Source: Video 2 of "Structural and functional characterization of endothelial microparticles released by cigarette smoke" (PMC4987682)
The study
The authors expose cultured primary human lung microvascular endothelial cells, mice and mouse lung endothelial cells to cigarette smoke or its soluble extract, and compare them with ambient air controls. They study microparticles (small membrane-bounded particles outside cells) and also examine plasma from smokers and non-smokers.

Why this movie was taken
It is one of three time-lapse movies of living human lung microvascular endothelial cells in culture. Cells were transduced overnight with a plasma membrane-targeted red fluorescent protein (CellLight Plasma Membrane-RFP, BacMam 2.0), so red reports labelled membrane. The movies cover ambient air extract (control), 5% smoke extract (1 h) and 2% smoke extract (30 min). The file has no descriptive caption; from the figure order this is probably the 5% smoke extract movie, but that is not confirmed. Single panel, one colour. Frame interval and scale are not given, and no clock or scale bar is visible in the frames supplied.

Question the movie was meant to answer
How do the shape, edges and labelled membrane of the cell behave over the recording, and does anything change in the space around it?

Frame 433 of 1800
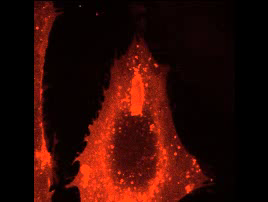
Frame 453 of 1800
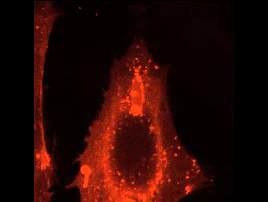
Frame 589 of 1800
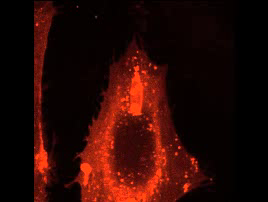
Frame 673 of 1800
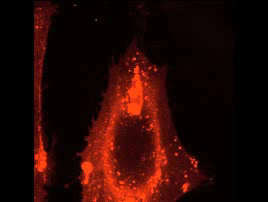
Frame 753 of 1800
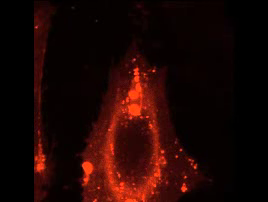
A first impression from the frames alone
The stalked bulb creeps steadily inward and toward the apex while its old tail end stays fixed. Seen: from 433 to 1793 the bulb's head moves toward the nucleus and apex by roughly a quarter of a nuclear width, in one direction. The bead from the end of its tail (about 1081 on) and the stranded lower-left tip hardly move, so stage drift is a poor explanation. The earlier notes follow the bulb's shape but not this movement. Known: actomyosin-driven cortical flow carries surface structures inward, and motors can pull endosomes inward. Inference: the head is coupled to inward flow or a track while its tail is held at an adhesion. Stretching between the two could explain the tail giving up a bead, a tension-driven scission that is neither classical blebbing nor simple endosome traffic.

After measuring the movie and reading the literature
Bright membrane bulb slides inward, then stops
In one shrinking lung blood-vessel cell, one bright club-shaped membrane body slid inward by about a quarter of the nucleus's width, faster in that direction than any other tracked spot, while the dim end of its tail paused and a bead stayed behind; then it stopped.

First, what is missing. The proposed cause needs actin, adhesion and microtubule markers, inhibitors or laser cutting of the stalk. None can be run on this one-colour movie, so force, anchoring and scission are untested. Everything below concerns one object in one cell.

At the left margin of the main cell sits a very bright body: a rod at first, a club with a stalk by about frame 500, and a teardrop at the end. The first reader said its head creeps steadily inward and apex-ward while its tail end stays fixed.

The movement is real. Over about 45 distinct images the head moved 13.4 px, of which 10.9 px, about 0.27 nuclear widths, remains after removing slow motion shared by remnants on both sides of the cell. It is also selective: during its moving phase, 0 of 73 other tracked puncta, and 0 of 17 in the same lamella, moved as far in its direction, although 4 of 73 were as fast in some direction. The margin beside the tail moved far less. This overturned my own first reading, passive carriage by cell contraction. Two neighbouring puncta moved the same way more slowly, so a narrow strip of cortical flow is as possible as motor transport.

The description needs correcting. Motion is not steady to the end: it breaks at image 41, about frame 1260, from 0.38 to 0.03 px per image. The tail end is still only from about frame 808 to 1078, and only its dim part. At 3 of 4 thresholds the tail pauses and the body lengthens by 2-3 px; at the strictest, the bright stalk moves on with the head and does not lengthen. A bead then stands apart and hardly moves. The head does not speed up when the tail lets go. So a held, stretched and cut stalk is possible, but a separate dim vesicle left at the margin fits as well or better. Saturation and 1-2 px detail prevent a decision.

By eye, 0 of 2 other movies show the sequence; in one, a bright body is carried with the contracting cell.

The paper reports contraction and particles from retracting filopodia-like tips. Fig. 1D appears to show this teardrop, unannotated. The nearest paper opened describes tubular compartments moving inward along microtubules in macrophages; tube scission by pulling and tip cleavage are also known. What remains is an unusual geometry in a single unlabelled object: a modest new case of a known kind.

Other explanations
1. Bulk contraction or cell-wide flow carrying the bulb, 15%. For: the cell does shrink (area at the 0.2 level 13,194 to about 12,000 px). Against: 0 of 73 puncta match the motion, the margin beside the tail moves far less, and shrinkage has mostly slowed by about image 35 without a break at 41.

2. Within the preferred reading, two causes are not separable: a narrow strip of actomyosin cortical flow (two neighbouring puncta for; the other left-lamella puncta against) or transport along microtubules (selective movement for; slow smooth speed and two co-moving neighbours against). I put them about equal.

3. Tension-driven scission of a held stalk (the first reader's inference), 10%. For: dim tail end still for about 9 images, length up 2-3 px at 3 of 4 thresholds, then bead and shortening. Against: no stretch at the strictest threshold; the head does not speed up when the tail lets go (0.43 then 0.40 px per image) and soon stops; continuity of bead and stalk is unresolved.

4. A separate dim vesicle already at the margin, touching the tail, which the stalk moved away from, 35% for the bead and hold. For: the strict-threshold stalk moves on without it. Against: not visible as separate before about f1078.

Rivals 3 and 4 concern the tail and are not exclusive of 1 and 2.

5. Shape change only, or drift or focus, 10% together. About 3-4 px of y motion is shared by remnants on both sides, but 10.9 px remains.

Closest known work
Nearest opened: PMC8203412 (passages). Rab10-positive tubules from macrophage premacropinosomes move centripetally along microtubules, and nocodazole disturbs this. Same: a tubular membrane body moving inward from the periphery. Different: there the peripheral body shrinks in place and the tubule goes in; here the bulb leads and the tail trails, in an endothelial cell, with no marker. What is left as new is this geometry in one unlabelled object.

PMC5576516 (opened, passages): pulling scaffolded membrane tubes, including by motors, cuts them. Closest mechanism for the first reader's scission idea; no scaffold or cut is shown here.

PMC7693753 (opened, passages): filopodial tips of trabecular meshwork cells are cleaved and the rest retracts. Similar bead-left-behind geometry, but external filopodia.

PMC4987682 (source, passages and Fig. 1): same cell; contraction and particles from retracting tips; bulb not discussed.

Search abstracts only, not opened: PMC9023195 and PMC7617726 (migrasomes on retraction fibres), PMC11378911 (Rho in endothelial retractions).

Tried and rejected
Whole-image registration: dominated by the fixed black border. Apex remnants as drift reference: they move about 14 px themselves, opposite to the side remnants. Whole-cell affine fit: residuals 1.8-2.8 px, too loose. Head tracking before about f478: lamella saturated. One reference script failed; its replacement recovered a synthetic (4,-5) px shift exactly, with a search range later widened. Nuclear width printed in a check used wrong columns; a check is used.

REJECTED ON RECHECK. My first reading, passive carriage with the retracting margin, relied on a margin estimate that overlaps the bulb and on punctum speeds averaged over the head's stopped phase; same-window tracking contradicts it. A sudden speed-up of the head at bead separation was looked for and not seen. A halt of the head together with the end of cell shrinkage was looked for; area slows earlier. The length p value in a check (0.0014) is not relied on: images are serially correlated and the effect is threshold-dependent.

